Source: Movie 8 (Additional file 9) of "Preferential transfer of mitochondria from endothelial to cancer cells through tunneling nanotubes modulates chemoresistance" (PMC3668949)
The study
The authors co-culture human cancer cells with stromal cells (endothelial or mesenchymal stem cells) and look for tunneling nanotubes (TnTs), thin membrane bridges between cells. They test whether cell contents pass between cell types and whether this matters for the cancer cells.

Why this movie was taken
It is a live confocal time-lapse of eGFP-expressing E4+ endothelial cells (E4+ECs) with MCF7 breast cancer cells. Only the E4+ECs were stained with MitoTracker DeepRed, a mitochondrial dye, before mixing; it is shown in green. WGA Alexa Fluor 594, added to the co-culture to label cell membranes, is shown in red. The large view is green only. A white box marks a region; yellow arrows link it to two enlarged insets, red above and green below. The cells are not labelled by type. The clock runs from 0 to 1 h 28 min 19 s, although the caption says 2 h. No scale bar is visible.

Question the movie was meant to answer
What happens over time to the endothelial mitochondrial label and the membrane label, in the whole field and in the boxed region?

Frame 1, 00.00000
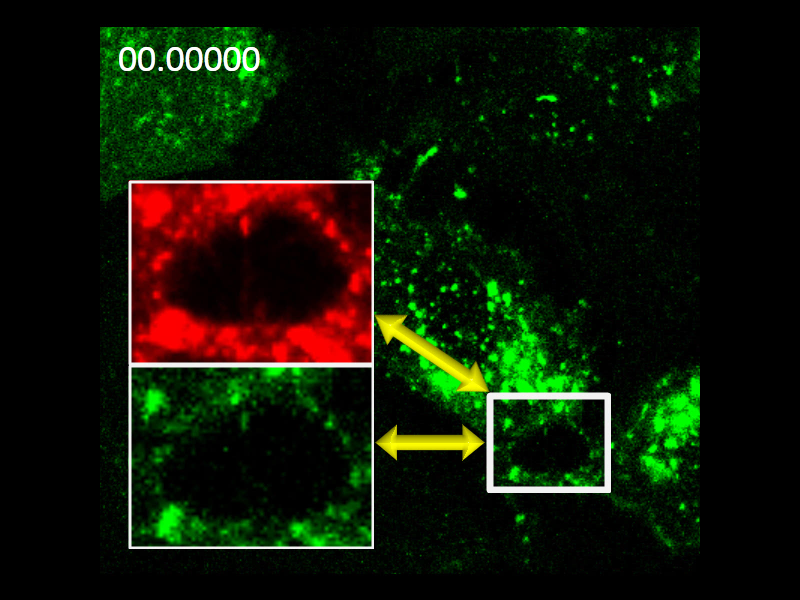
Endothelial cells and MCF7 cancer cells share this dish, and the experiment asks whether endothelial mitochondria reach the cancer cells. Mitochondria accumulate MitoTracker because their inner membrane is negatively charged, and they normally travel along microtubules, dividing and fusing. In other co-cultures, actin-supported nanotubes can carry organelles between cells. Because only endothelial cells were preloaded, label inside an MCF7 cell could mean mitochondrial transfer, but leaked dye or engulfed debris could produce it too. WGA binds surface glycoproteins and sugars, and live cells then internalise it by endocytosis.

At the start, the label is already uneven among cells. The central cell and its neighbour beside the box hold dense clusters of mitochondrial signal, mostly as dots and short fragments rather than a long network. Another cell, at the upper left, is diffusely labelled, perhaps by dye outside polarised mitochondria, while other areas hold only scattered spots. Without cell-type labels, I cannot say which are donors or recipients.

In the box, crowded WGA-positive membranes, probably including endosomes, and weaker mitochondrial label surround an oval that excludes both. This is probably a nucleus, though a gap between cells is possible. A faint WGA line crosses it from a brighter spur, so it could be a membrane fold or a thin bridge. One frame cannot show transfer.

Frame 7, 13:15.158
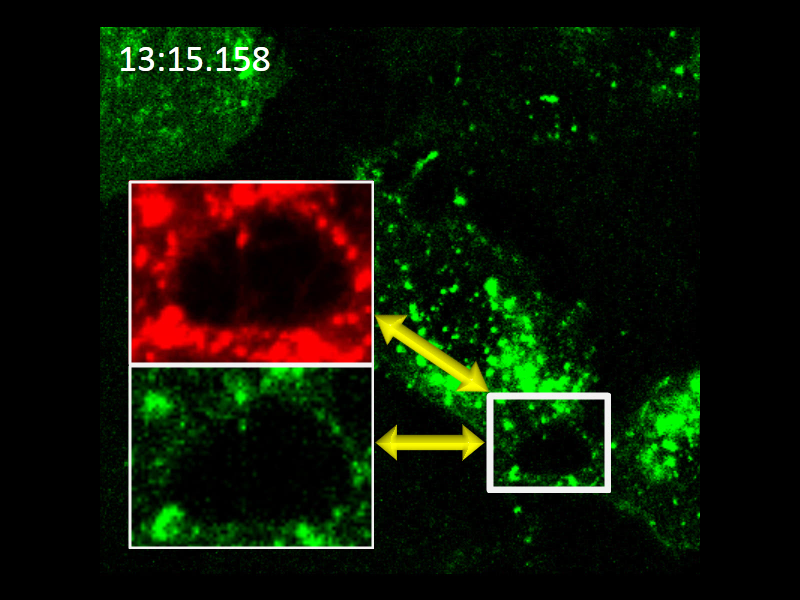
The cells mostly hold their organelles in place over these 13 minutes, with local shuffling. The dense MitoTracker clusters of the central cell and its neighbour keep their positions while dots within and around them rearrange. On a fine process leaving the boxed cell, a bright MitoTracker body creeps toward that cell. This could be an organelle carried along the process or membrane being reeled in, and its source is not visible.

In the box, the WGA spur has rounded into a small body that starts inward along the membrane line, covering roughly 15% of the dark oval's width. A compact MitoTracker dot sits with it, though its enlarged view runs one time point behind here. Cargo entering a thin bridge, a bulge on a membrane strand, or an endosome moving over a nucleus could all begin this way.

The line persists, so it is a real structure, and fainter oblique strands have joined it. WGA-rich cytoplasm edges inward on one side, but the oval keeps its overall area, so it reshapes without closing. That leaves a gap and a nucleus both open.

The dot and several larger clumps coincide with bright WGA, so dye in endosomes or bleed-through could explain some of this signal instead of mitochondria.

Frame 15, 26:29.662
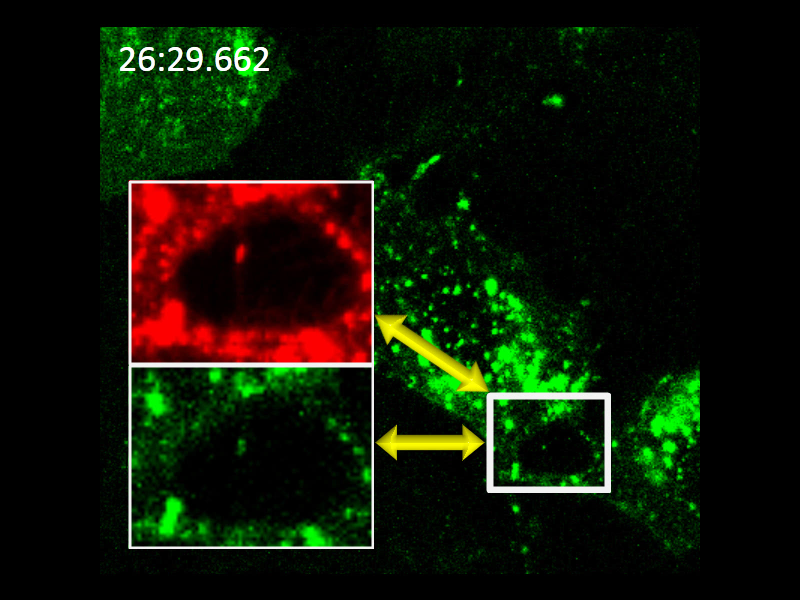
The small WGA-positive body has left the rim and travels along the membrane line into the dark oval, where it now sits clearly separate from the edge. It advances at every step from 13 to 22 minutes, reaching about 30% of the way across. The enlarged views still show the 22-minute state at this point, so they give no evidence of a halt. MitoTracker signal moves with it as a compact dot. This steady creep suits cargo inside a thin bridge or a bulge sliding along one, perhaps driven by actin or membrane flow, but an endosome moving in cytoplasm above a nucleus would look similar. Joint movement makes it one object without proving a mitochondrion, because dye in an endosome or bleed-through remains possible. It has not reached the far side, so no transfer is shown.

The oval keeps its area while its outline shifts, and its faint oblique strands persist. Elsewhere the dense mitochondrial clusters stay in their cells at unchanged brightness. The scattered spots at the upper right vanish together within a single interval, between 13 and 18 minutes, while a short rod beside them remains. A focus shift of the whole field would have dimmed the clusters too, so a thin labelled cell margin or debris has probably lifted or moved away locally.

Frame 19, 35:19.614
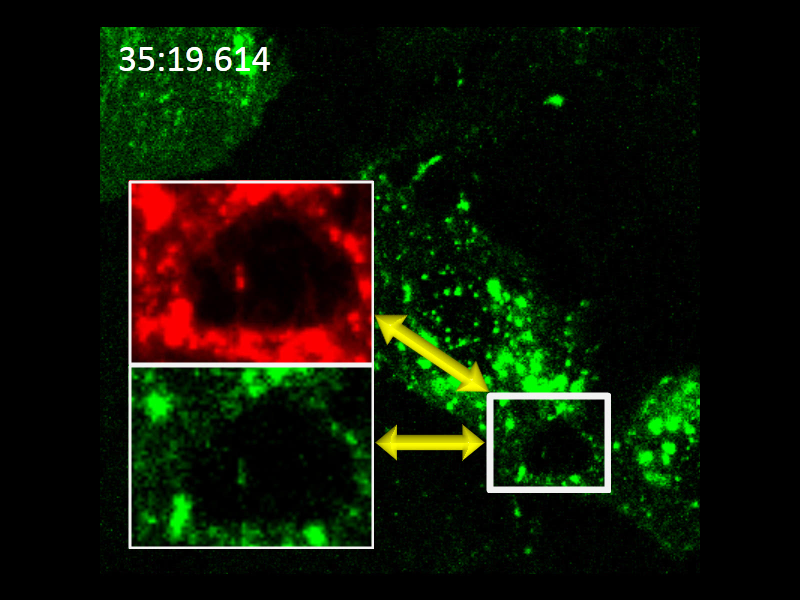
The small body keeps travelling along the membrane line. It rounds up as it advances, then stretches lengthwise into a beaded streak by about 31 minutes, when its front is a little past midway across the dark space. MitoTracker and WGA signals move and elongate together along the line, which suits cargo squeezed inside a thin tube, or a membrane bulge spreading along it. Net progress is small over each roughly four-minute step. Motor-driven organelles usually move much faster, so slow membrane or actin flow, or repeated stops and reversals between images, is more likely. Free diffusion is unlikely for a large body in a tube: theory for membrane tethers puts passive transport over about ten micrometres at months (PMC6334941). The dye still cannot distinguish a mitochondrion from a labelled endosome, and the body has not reached the far rim.

WGA-rich cytoplasm also advances from the upper-left rim, giving the oval an angular outline, and another strand across it becomes clearer. The oval loses only a few per cent of its area, so this is reshaping more than closure; a bridged gap or a deforming nucleus would both fit. The large mitochondrial clusters stay within their cells.

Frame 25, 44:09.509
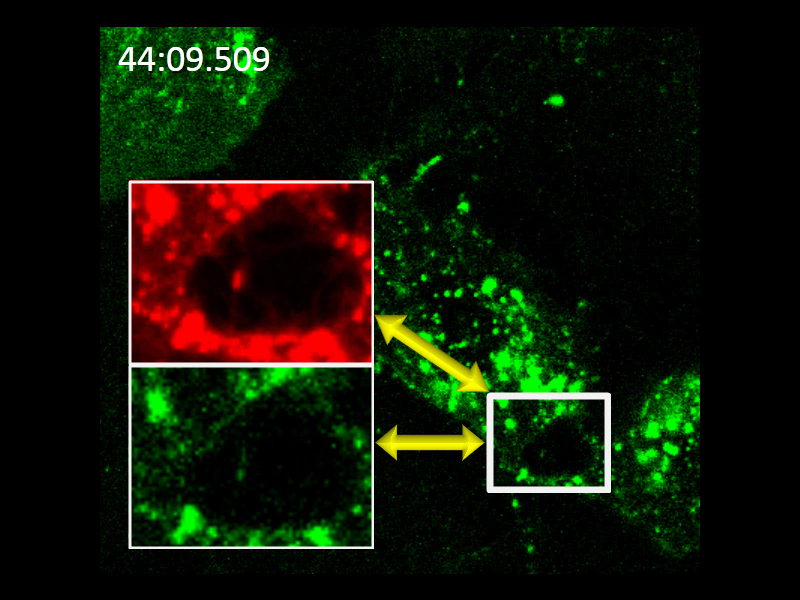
The travelling body stalls about midway along its membrane line and draws together: the beaded streak, still two joined pieces near 40 minutes, is a single short, slightly tilted body by 44. Cargo released from tension or squeezing would shorten this way, as would a membrane bulge rounding up, but rotation or slight defocus could mimic it. Weak MitoTracker signal stays with the WGA body through the pause, so the two labels still behave as one object.

WGA now shows the line continuing beyond the body toward both rims, consistent with a continuous strand. Other strands change from upright to oblique to curved, so these are flexible, remodelling membranes, such as thin bridges or surface folds, rather than a set of fixed, taut tubes.

A thin MitoTracker line appears along the upper-left rim, possibly an elongated mitochondrion or dye outlining that edge. It does not cross the dark space. On the fine process outside the box, the bright MitoTracker body that had paused moves toward the boxed cell again, showing that labelled material can travel along a thin extension here, though its origin is out of sight. The large clusters remain in their cells, so transfer is still not shown.

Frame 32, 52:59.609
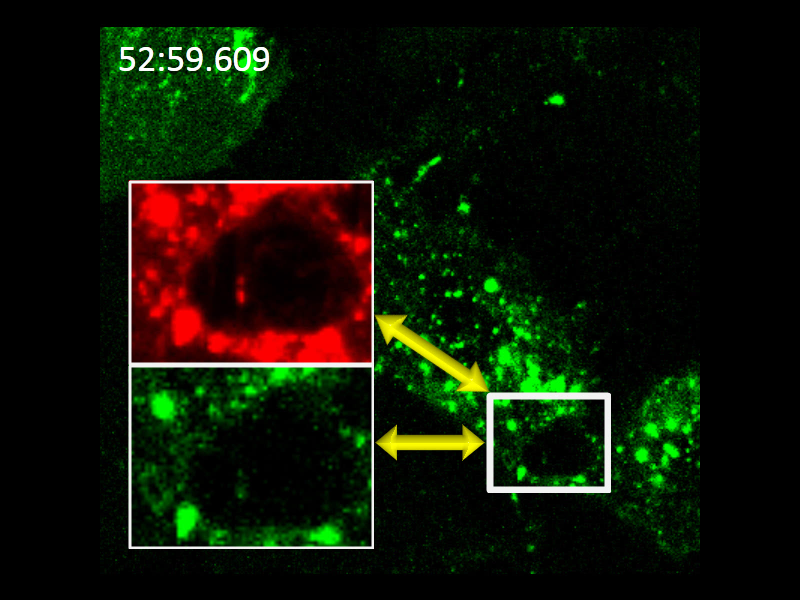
The small WGA body resumes its slow travel toward the far rim, then stretches again into two beads, the leading one brighter. This second cycle of compact advance followed by elongation suggests a deformable object, such as vesicles in a narrow tube or a membrane bulge being drawn out along a strand. Two closely packed endosomes separating slightly would look the same. MitoTracker signal, weak but clearly above the dark surroundings, shifts in the same direction, so dye probably still accompanies the body, but bleed-through is not excluded and no mitochondrial shape can be made out. The body remains short of the far rim.

The curved strands fade while faint upright ones become clearer beside the travelling body, which again suggests mobile membranes, although focus drift could contribute. The MitoTracker line I noted along the upper-left rim has given way to separate dots, so it was either short-lived or a chance alignment and is weak evidence for an elongated mitochondrion.

On the fine process outside the box, the bright MitoTracker body reaches the margin of the boxed cell by 53 minutes. Retrograde organelle transport in the cell's own process would produce this, as would uptake from elsewhere, so it does not by itself show transfer. The large clusters stay in their cells.

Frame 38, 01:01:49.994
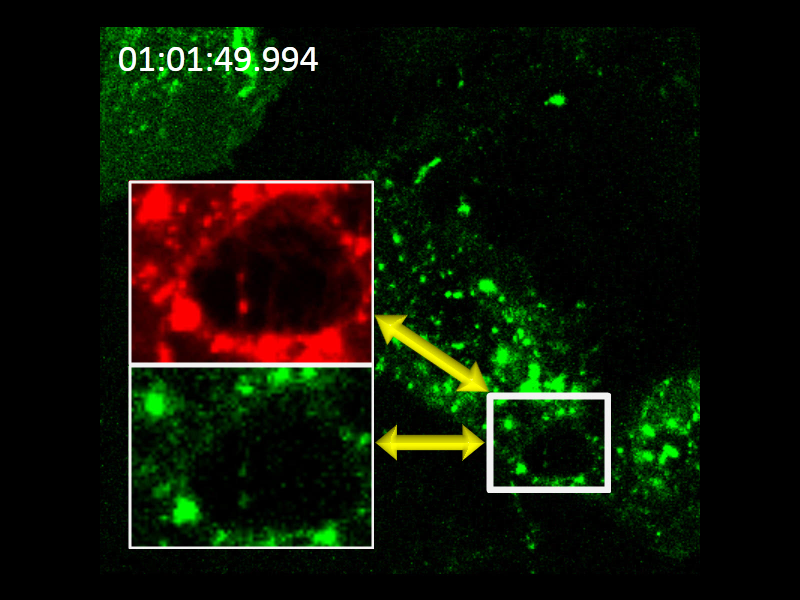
The travelling body comes apart into two distinct beads along its membrane strand. By 57 minutes the leading bead has advanced toward the far rim while the trailing one has slipped slightly back. By about 62 minutes both have edged forward, joined by a thin WGA line that also runs back toward the starting rim. This opposite movement fits vesicles separating inside a tube, or one membrane bulge pearling into two under tension; rigid cargo sliding as a unit now looks less likely. Two faint MitoTracker spots roughly match the beads, so both may carry dye, although bleed-through would give the same pairing. The leading bead is close to the far rim but has not entered it.

Upright strands sharpen again across the dark space, supporting mobile membrane. Outside the box, the bright MitoTracker body that had reached the cell margin is no longer seen on the fine process, so it has probably passed into the edge of the boxed cell, where the drawn frame hides it. Its sparse dotted track stays behind with a second body farther out. The large clusters shuffle locally within their cells. They have lost about 16% of their signal since 44 minutes while the upper-left cell has not dimmed, so bleaching of the whole field is not the main cause.

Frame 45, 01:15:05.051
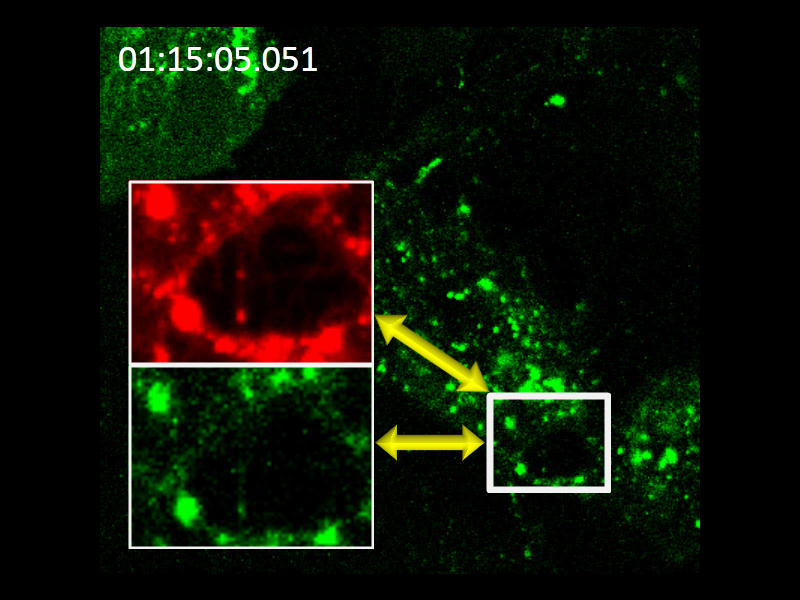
The two beads on the membrane strand keep separating, and now only the leading one is really travelling. It creeps toward the far rim in ever smaller steps while the trailing bead stays nearly in place without losing its WGA signal. This suits separate cargoes in a narrow tube, one stalled, or membrane swellings drawn apart along a strand; vesicles moving separately through cytoplasm remain possible. WGA still faintly marks the strand between and beyond them. MitoTracker again shows a weak spot at the leading bead and a thin trace along the strand, but bleed-through would look alike. The bead ends close to the rim without visibly joining it, so delivery is not shown.

Across the dark space, WGA now reveals a faint ringed, rounded compartment and more strands. A vacuole or nuclear feature could look like this, so the bridged-gap reading is less secure. MitoTracker clusters dim further in the central cell and its neighbour while the upper-left cell keeps its label, so defocus or a local change fits better than bleaching, and no export is visible. On the fine process outside the box, the outer body shifts slightly farther from the cell, while the dotted line behind it remains.

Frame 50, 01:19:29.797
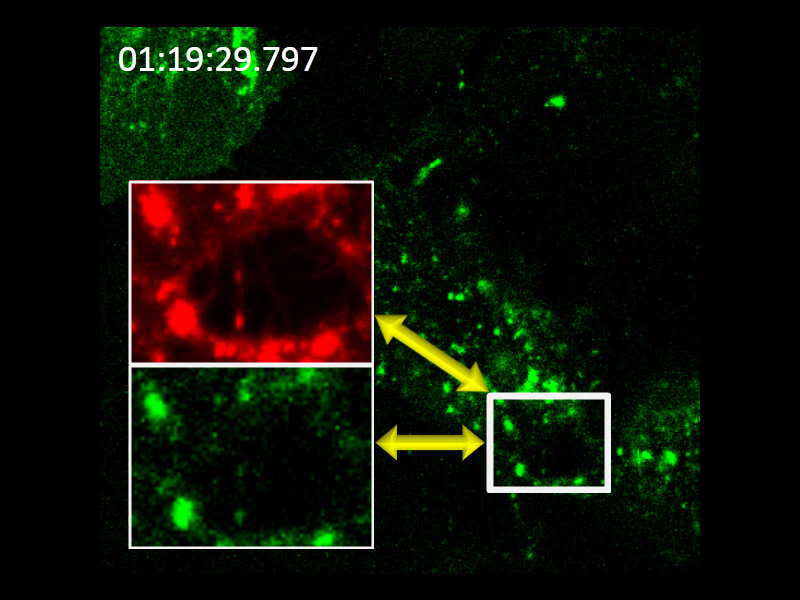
The leading bead has nearly stalled just short of the far rim. It edges only slightly closer and stretches a little along the strand, while the trailing bead, still joined to it by a thin WGA line, barely moves. Obstructed cargo in a narrow tube would slow like this, as would a membrane swelling held near the strand's anchorage, or vesicles that have lost their transport force. A weak MitoTracker spot remains near the leading bead, with another near the trailing one, and the trace between them is weaker but still detectable. It was therefore probably not noise: dilute dye along the strand or bleed-through from its WGA could leave it. No delivery is visible.

The strands across the dark space remodel more than the beads do: the ringed compartment dissolves into oblique, crossing WGA lines. I gave that ring too much weight against a bridged gap, because it lasted only minutes. A membrane mesh over a gap fits, though folds above a nucleus would also change this way. MitoTracker clusters dim further but stay within their cells.

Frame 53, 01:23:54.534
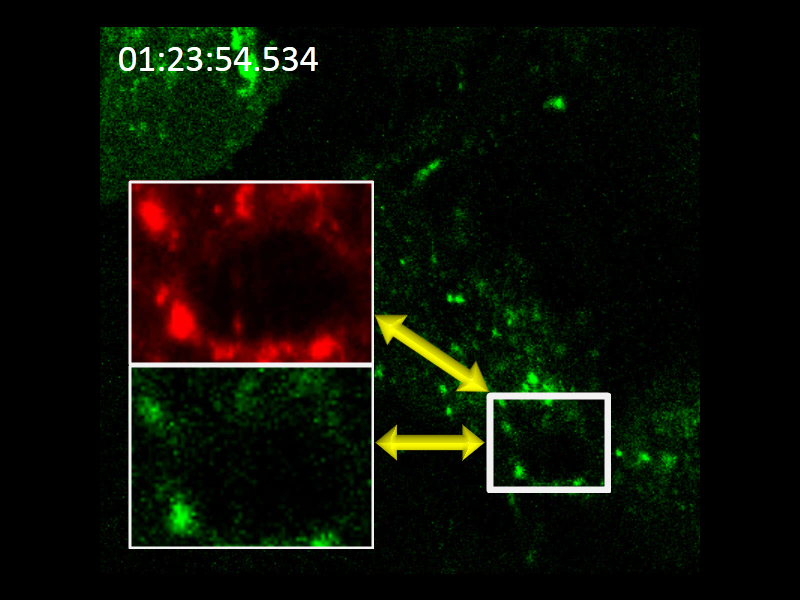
The beads show no convincing further travel, so the leading one is probably still stalled just short of the far rim. Its tiny shift matches a shift of the neighbouring WGA clumps, so it reflects drift of the region, not transport. The trailing bead and the strand between them have nearly faded, and MitoTracker at the leading bead has fallen by about half, to a barely visible trace.

This loss does not mean cargo was delivered or the bridge broke. WGA softens and dims across the whole box, and the MitoTracker clusters dim by about a quarter in the central cell and its neighbour while the diffusely labelled upper-left cell changes little. Defocus explains this better than bleaching alone, because fine structures leave a thin optical section more readily than label spread through a cell.

The crossing strands disappear together too, which a focus change would explain. Their earlier rearrangements happened while the rim vesicles stayed sharp, so those still suggest membrane remodelling. The dark oval persists and could still be a bridged gap or a nucleus.

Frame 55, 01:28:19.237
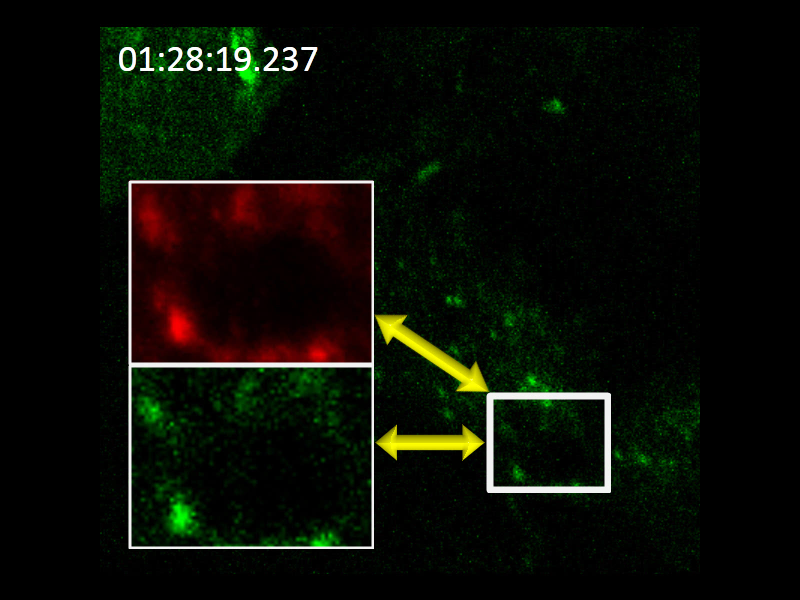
The bead's fate cannot be followed any longer: it and the last trace of its strand vanish from the WGA view, with no new body at the far rim to suggest delivery. The surrounding WGA clumps stay roughly in place but blur and dim, so the membranes have probably drifted out of the optical section, perhaps with some bleaching, rather than a bridge breaking.

MitoTracker dots soften across the field in step, and the upper-left cell's diffuse label now drops by nearly a third as well, about as much as the central cell's signal. Synchronous loss in separate cells argues against organelle export or a local collapse of mitochondrial potential. The enlarged MitoTracker view has not refreshed, so it gives no new evidence about cargo.

Over the whole movie, a WGA-positive object with weak MitoTracker signal crept along a strand, split and approached the far rim. That fits nanotube transport, but vesicles above a nucleus remain possible, because the dark oval outlasts the strands. A second MitoTracker body crept along a fine process to the margin of the boxed cell. Mitochondrial identity, donor and recipient cells, and completed transfer are all unproven.

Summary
Endothelial mitochondria carry preloaded MitoTracker beside MCF7 cells. In other co-cultures, membrane nanotubes can carry organelles between cells. Here the dense MitoTracker clusters stayed within their cells, shuffling locally. The clearest event was in the box, where WGA-rich membranes surround a dark oval crossed by a faint WGA strand. A WGA-positive body began as a spur on one rim (0 min), moved inward by 13 min, stood clear of the rim by 22 min and passed midway by 31 min, with weak MitoTracker signal throughout. It paused until 44 min, shortening, then stretched into two beads by 53 min. The beads were distinct by 57–62 min; the leading one slowed from about 66 min and had nearly stalled just short of the far rim by 1 h 19 min. Slow membrane or actin flow, or interrupted motor transport, could produce this. Outside the box, a MitoTracker body crept along a fine process to the boxed cell's margin by 53 min. By 1 h 28 min fine structures had blurred and dimmed across the field, probably through defocus and bleaching. The oval kept nearly constant area, so a bridged gap and a nucleus are both still possible.

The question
Partly answered. Across the field, MitoTracker stays mainly in the cells that held it at the start, with local rearrangement. The central cell and its neighbour dim gradually, mostly after about 45 min, losing 34–40% by 1 h 15 min while the upper-left cell loses under 10%; all then fade together at the end. Scattered spots at the upper right vanish locally between 13 and 18 min. In the box, a WGA-positive object travels most of the way along a strand and divides into two beads (31 min, 53 min, 1 h 19 min). Weak MitoTracker signal accompanies it at every time point until 1 h 19 min, then nearly disappears as the view blurs. The movie therefore supports slow movement of membrane, perhaps with endothelial dye. Bleed-through is not excluded, and MitoTracker dyes, including Deep Red, can pass between cells without mitochondria (PMC13030966, PMC10917768). It does not show arrival in a recipient, identify a mitochondrion, or establish donor and recipient cells, so mitochondrial transfer is not demonstrated.

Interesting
First, the travelling body elongates and becomes two beads joined by a thin strand, and its MitoTracker signal follows. This could be membrane pearling under tension or two cargoes separating, and the paired signal could be dye in endosomes or bleed-through. I am confident of the split, unsure of its cause. Single-dye controls, fast three-dimensional imaging with an actin label, then correlative electron microscopy, would show what it is and whether it lies inside a tube.

Second, on the fine process outside the box, an inner MitoTracker body moves toward the boxed cell (0–53 min) and is lost at its margin, while an outer one ends farther away. Organelles moving in the cell's own process, or in a bridge from an unseen cell, could do this. I am confident of the movement, not of its source. A wider field with both cell types marked would show where the process leads.

Third, dense MitoTracker clusters in the cell beside the box resolve into larger, rounded bodies by 35–53 min. Mitochondria may be fragmenting or swelling, perhaps from light stress, dye may be in lysosomes, or focus drift may have removed surrounding haze. I am moderately sure of the change. A genetic mitochondrial marker, a lysosomal marker and lower light doses would test this.

